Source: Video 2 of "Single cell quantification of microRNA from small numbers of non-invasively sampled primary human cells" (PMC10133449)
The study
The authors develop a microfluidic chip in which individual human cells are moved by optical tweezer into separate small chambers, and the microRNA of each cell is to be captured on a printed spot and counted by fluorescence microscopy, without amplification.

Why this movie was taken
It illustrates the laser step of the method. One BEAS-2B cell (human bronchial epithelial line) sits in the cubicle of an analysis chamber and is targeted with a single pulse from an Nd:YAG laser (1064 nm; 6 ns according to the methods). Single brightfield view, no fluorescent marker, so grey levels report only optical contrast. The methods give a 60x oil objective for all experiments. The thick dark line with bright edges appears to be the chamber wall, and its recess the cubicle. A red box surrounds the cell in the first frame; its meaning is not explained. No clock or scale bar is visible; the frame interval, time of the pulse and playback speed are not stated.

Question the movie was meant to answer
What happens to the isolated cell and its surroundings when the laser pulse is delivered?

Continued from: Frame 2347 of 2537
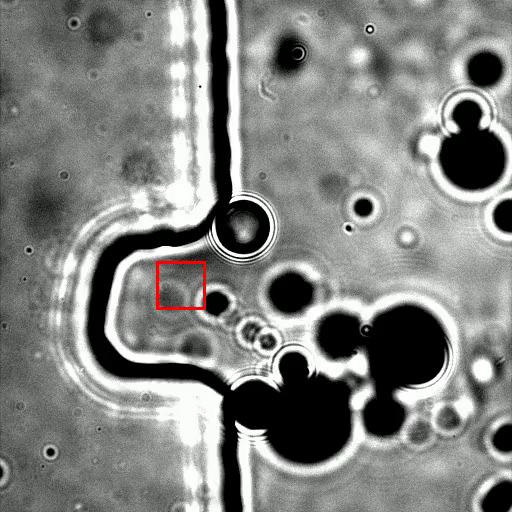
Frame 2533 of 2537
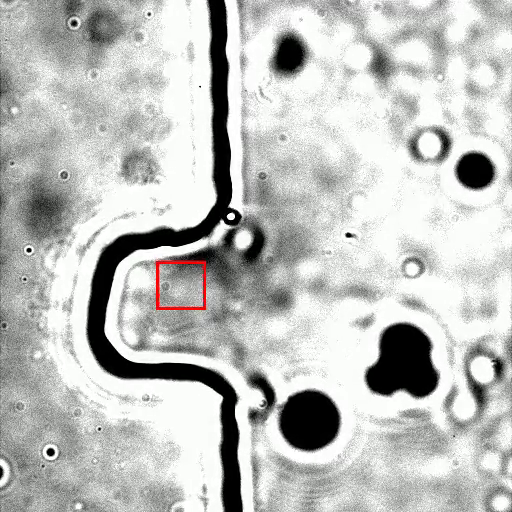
The gas from the fourth cell's second pulse is redissolving, and no cell or sizeable remnant reappears in the cubicle. The blurred bodies noted in the recess fade early, so they were probably gas at another height, and most small bubbles are gone by frame 2440. The corner bubbles shrink or vanish, while the largest beside the mouth loses about a third of its width.

As the corner bubbles retreat, they uncover the two crescent-edged bodies that already lay by the mouth before this cell was first hit. Their return in the same places shows that they are attached features which survived both pulses, not residue deposited by the gas; the stretched contrast only makes them look darker. A chamber bubble becomes three-lobed instead of round, probably because its edge is pinned to the surface or debris.

The curved fragment stays put, so strong flow has probably ceased. All four cells lost their recognisable structure, while the walls stayed continuous. Argonaute–microRNA release remains unseen; brightfield cannot tell how much reaches the capture spot or sticks to debris.

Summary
Each isolated BEAS-2B cell holds its microRNAs behind its plasma membrane, mostly bound to Argonaute proteins, until a focused laser pulse breaks it open mechanically. The movie follows four cells, carried in turn to the laser target by the stage, which probably crosses a chamber wall between one site and the next. Each cell stays round and granular until it abruptly loses all recognisable structure: between frames 207 and 217, 799 and 809, 1292 and 1297, and 2221 and 2230. This speed fits plasma formation and cavitation rather than osmotic lysis or apoptosis. The gradual loss of rim and coarser granules seen beforehand were probably a small focus change, not leakage.

Residual gas then fills the cubicle or its mouth and slowly redissolves, small bubbles generally first. The third cell leaves stringy debris that starts to recoil by frame 1306, curls into a clump by frame 1334 and is broken up by a probable second pulse between frames 1615 and 1619. The fourth cell's site receives a second pulse at about frame 2341. By frame 2533 no cell has reappeared there.

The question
The pulse destroys the cell, fills its surroundings with gas bubbles and throws debris about seven cell widths into the chamber, while the wall stays continuous. The movie answers this clearly for cell structure: frames 206 to 216 and 799 to 809 each show an intact cell, a flash (frames 211 and 805) and its loss, and frame 1297 shows the wreckage. It answers only partly overall. A third flash (frame 2341) marks the second pulse at the fourth site; the first pulses on cells three and four and the second on cell three are inferred from sudden change, and the primary cavity is never resolved. Two sites apparently received a second pulse, so one may not always clear the remnant. MicroRNA release, integrity and capture are invisible in brightfield.

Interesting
The third cell's strand folds back to the wall (frames 1297 to 1334), its reach falling from about two cell widths to little more than one, which could mean that chromatin or cytoskeleton survives as an elastic network able to trap Argonaute–microRNA complexes. I am fairly sure of the recoil but unsure of its identity; a tiny bubble on the strand and the shrinking large bubble could also pull. A DNA dye, an actin label and DNase treatment would test it.

A granular speck remains where a chamber bubble dissolves (frames 2326 to 2336). In other work, gas bubbles left by a femtosecond laser lasted about 0.2 s in saline but 26 s with albumin, because protein coats their surface [PMC9643501]. Gas here may likewise collect the cell's protein or membrane and divert microRNA from the capture spot. Confidence is low: one speck is thin evidence, and it could be debris that was already there. Membrane dye, labelled Argonaute and pulses in cell-free medium would help.

Cells two to four look whole after earlier pulses more than twenty-five cell widths away and probably behind walls, so lethal effects seem local. I am fairly sure they kept their shape, but not that they avoided leaks or stress. A membrane-impermeant dye, calcium imaging and microRNA counts from unshot neighbours at known distances would test this.

